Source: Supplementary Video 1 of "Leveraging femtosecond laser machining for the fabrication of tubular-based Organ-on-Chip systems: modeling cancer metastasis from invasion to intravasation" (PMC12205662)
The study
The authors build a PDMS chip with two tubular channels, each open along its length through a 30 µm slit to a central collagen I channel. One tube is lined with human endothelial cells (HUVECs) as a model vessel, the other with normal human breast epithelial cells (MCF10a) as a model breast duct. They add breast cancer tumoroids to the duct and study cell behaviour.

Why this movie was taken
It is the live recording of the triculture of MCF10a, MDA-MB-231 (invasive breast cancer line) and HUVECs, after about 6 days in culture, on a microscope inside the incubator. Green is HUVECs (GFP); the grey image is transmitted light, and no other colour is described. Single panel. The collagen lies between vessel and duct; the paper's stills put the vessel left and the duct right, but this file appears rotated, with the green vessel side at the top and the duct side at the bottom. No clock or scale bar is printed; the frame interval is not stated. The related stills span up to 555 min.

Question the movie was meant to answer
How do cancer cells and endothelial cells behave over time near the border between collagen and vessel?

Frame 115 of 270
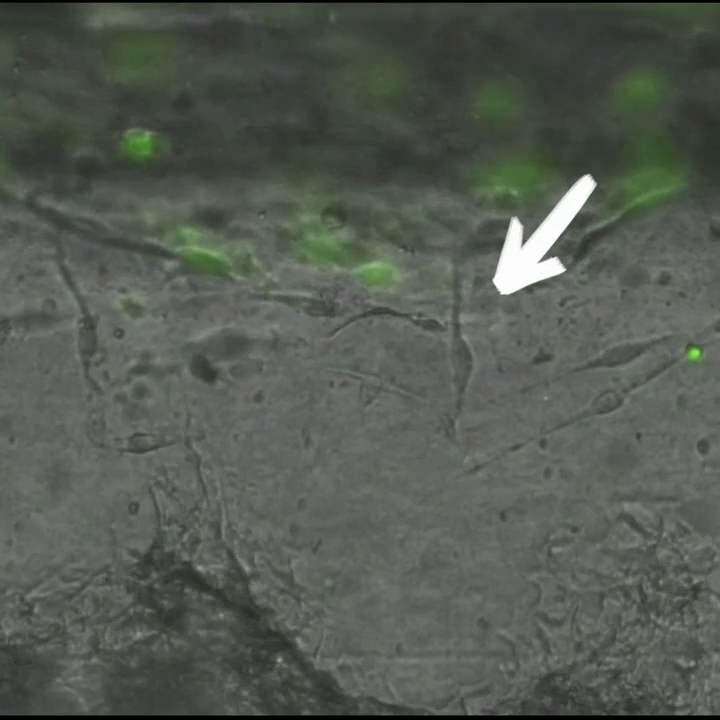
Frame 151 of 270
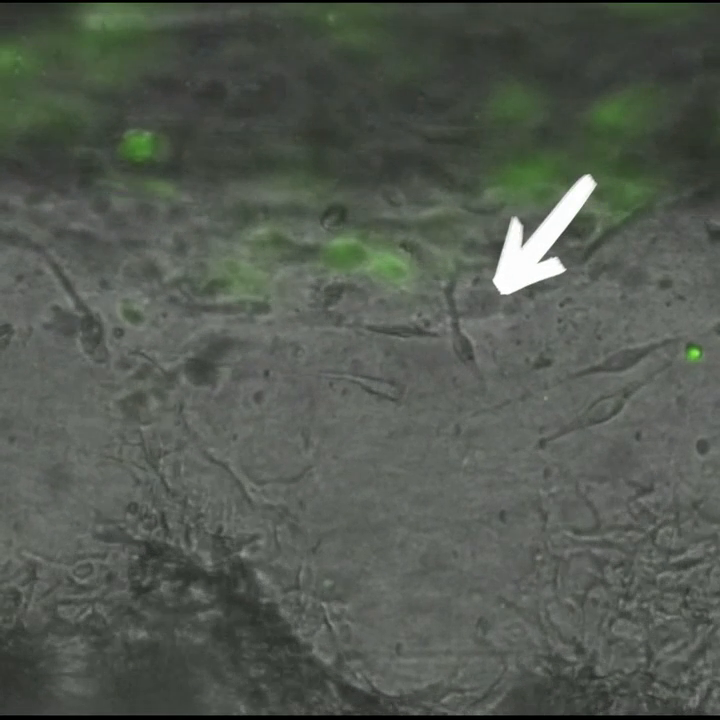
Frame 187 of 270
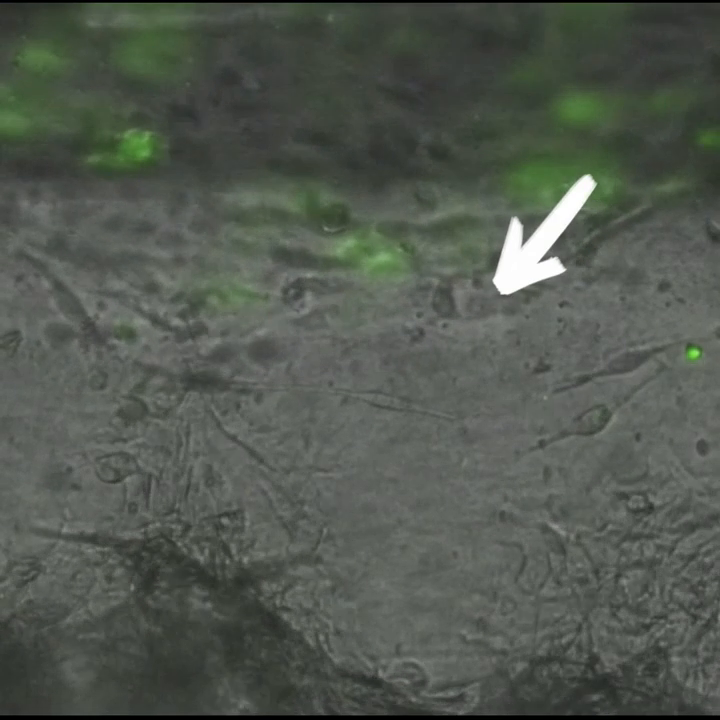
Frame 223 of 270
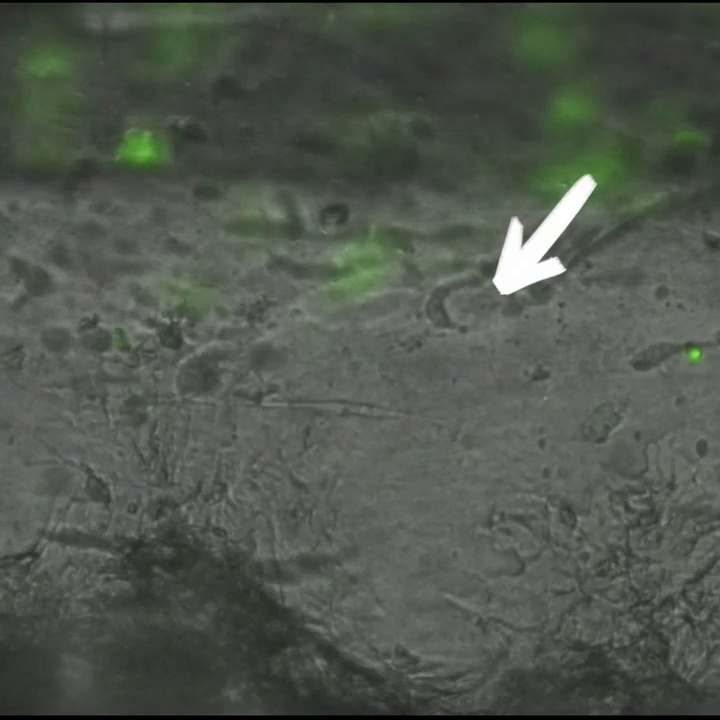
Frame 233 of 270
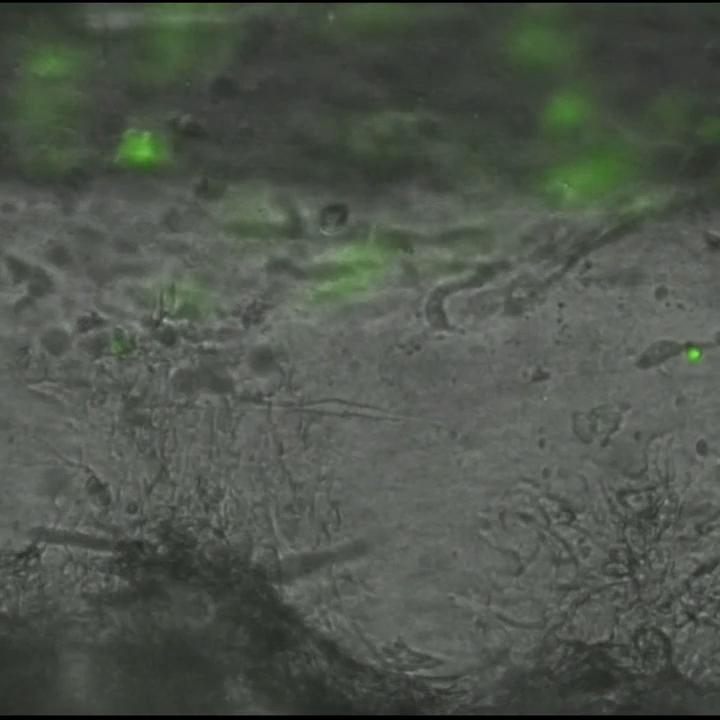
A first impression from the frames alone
The cell called intravasating enters the border, then bends and spreads along it. Seen: the vessel-side tip gives up little ground while the body and rear are drawn in (144-174). The cell compacts beside GFP-positive endothelium (174-187), curves (197-223), then lengthens along the gel-side margin to 265. No lumen arrival is visible. Inference: this may be incomplete intravasation, arrest at a basement-membrane or endothelial barrier, or a perivascular position resembling vessel co-option. One plane cannot exclude that part of the cell has crossed.

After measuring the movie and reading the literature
"Intravasating" cancer cell stops beside vessel border
One cancer cell that is said to enter a model blood vessel pulls itself up to the vessel border, becomes compact and bends, but in this single-plane movie it is never seen reaching the vessel's interior, and its later stretching along the border may include neighbouring cells.

The deciding test is missing: no z-stack, cancer-cell label or junction marker exists for this movie, so it cannot show on which side of the endothelium the cell lies.

A metastasising cell must reach a vessel, pass between endothelial cells and enter the lumen. The movie is offered as a record of that passage. It holds 45 distinct images, by eye 15 min apart, and runs about four hours past the last published still at image 28.

What is seen, in 1 measured cell: the spindle's vessel-side end loses only about 9 µm while its rear advances about 55 µm. Landmarks beside it hardly move. It becomes a compact body without GFP next to GFP-bearing tissue, then a C-shape. The body stays in focus at the gel-side margin for the last 17 images. The second marked cell also draws into the border by eye, without a clear bend. Neither (0 of 2) is seen reaching the dark lumen-side band, some 40 µm away for the first cell. That band is a projected edge.

What went against the reader, and against me: the drawing-in begins earlier than stated. The body does not hold its place; it shifts about 10 µm back toward the gel, as part of the gel also does. The 'lengthening' is weak. Its first segment grows in the open, but it meets a blob already there, curves round another body, was partly hidden by the authors' arrow, follows a line already present at images 24-28, and separates from the body in two late images. Several cells may be read as one. Identity rests on the authors' tracking, since strands at the border lack GFP too.

Best reading, inferred at about 55%: this cell is at or in the border, abluminal or stalled at an early step. Partial entry out of plane remains possible. Basement-membrane arrest and co-option are untested.

The paper shows approach and compaction (Fig. 6h-o), claims entry in Results and legend, and says 'first stages' in Discussion. No other figure opened shows this experiment live. The movie supports the cautious wording for this cell only; labelled cells in Fig. 5f are separate evidence.

The behaviour is known: MDA-MB-231 cells drawn onto, crawling along and entering HUVEC networks were filmed in 3D (PMC8331046). Only the setting is new. The value is a caution that this clip alone does not demonstrate completed intravasation.

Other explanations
1) Partial intravasation out of plane (about 20%). FOR: the tip overlaps weak GFP tissue at u15-u21; the endothelium curves in z. AGAINST: body stays sharp at the gel-side margin.
2) The late shape is several cells or edges seen together (about 20% as the main account, likely as a contributor). FOR: pre-existing blob and grey body, arrow cover, early curved line, body and arm separate at u41 and u45. AGAINST: the first arm segment grows in the open at u34-u38, and body and arm join as one object at u38-u40, u43 and u44 (partly under the arrow to u39).
3) Not an MDA-MB-231 cell (about 5%). FOR: the flanking strands, perhaps the legend's 'two HUVECs', lack GFP too (-2.6 to -0.6; HUVEC +34 to +39), so GFP absence does not identify it. AGAINST: the authors follow it from the gel as a cancer cell (Fig. 6h).
4) Stage drift as the cause of the shortening: excluded.

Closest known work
Nearest: PMC8331046 (opened by keyword). Confocal 4D: MDA-MB-231 reach HUVEC networks by filopodia, elongated cells contract and are drawn to the surface, 0 of 100 adhered cells detach, they crawl along the surface, some penetrate and exit. Same cell pair and sequence. Differs: Matrigel, networks without lumen. Left as new: only the setting (collagen I against a tubular vessel in a duct-vessel chip), in one unresolved cell.
PMC12339728 (opened by keyword): abluminal migration of MDA-MB-231 along zebrafish cerebral veins.
PMC12232236 (opened by keyword): chip with MDA-MB-231 and HUVECs; spindle to contracted shape change over 3-6 h of invasion.
PMC4822155, PMC6041265 (not opened; search openings): melanoma angiotropism.

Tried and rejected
Drift as cause of the shortening: rejected. Automatic segmentation over the whole cell: merges with border and arrow, so tip rows come from a ridge profile. Arrow-masked body tracking worked for u29-u45 and corrected my earlier statement that the body stays in one place. GFP as identity test: uninformative. Landmarks 'lumendead' and 'bottomline' drifted on changing texture and were not used. Two searches for arrested or perivascular cells in chips gave no closer match; not proof of absence.

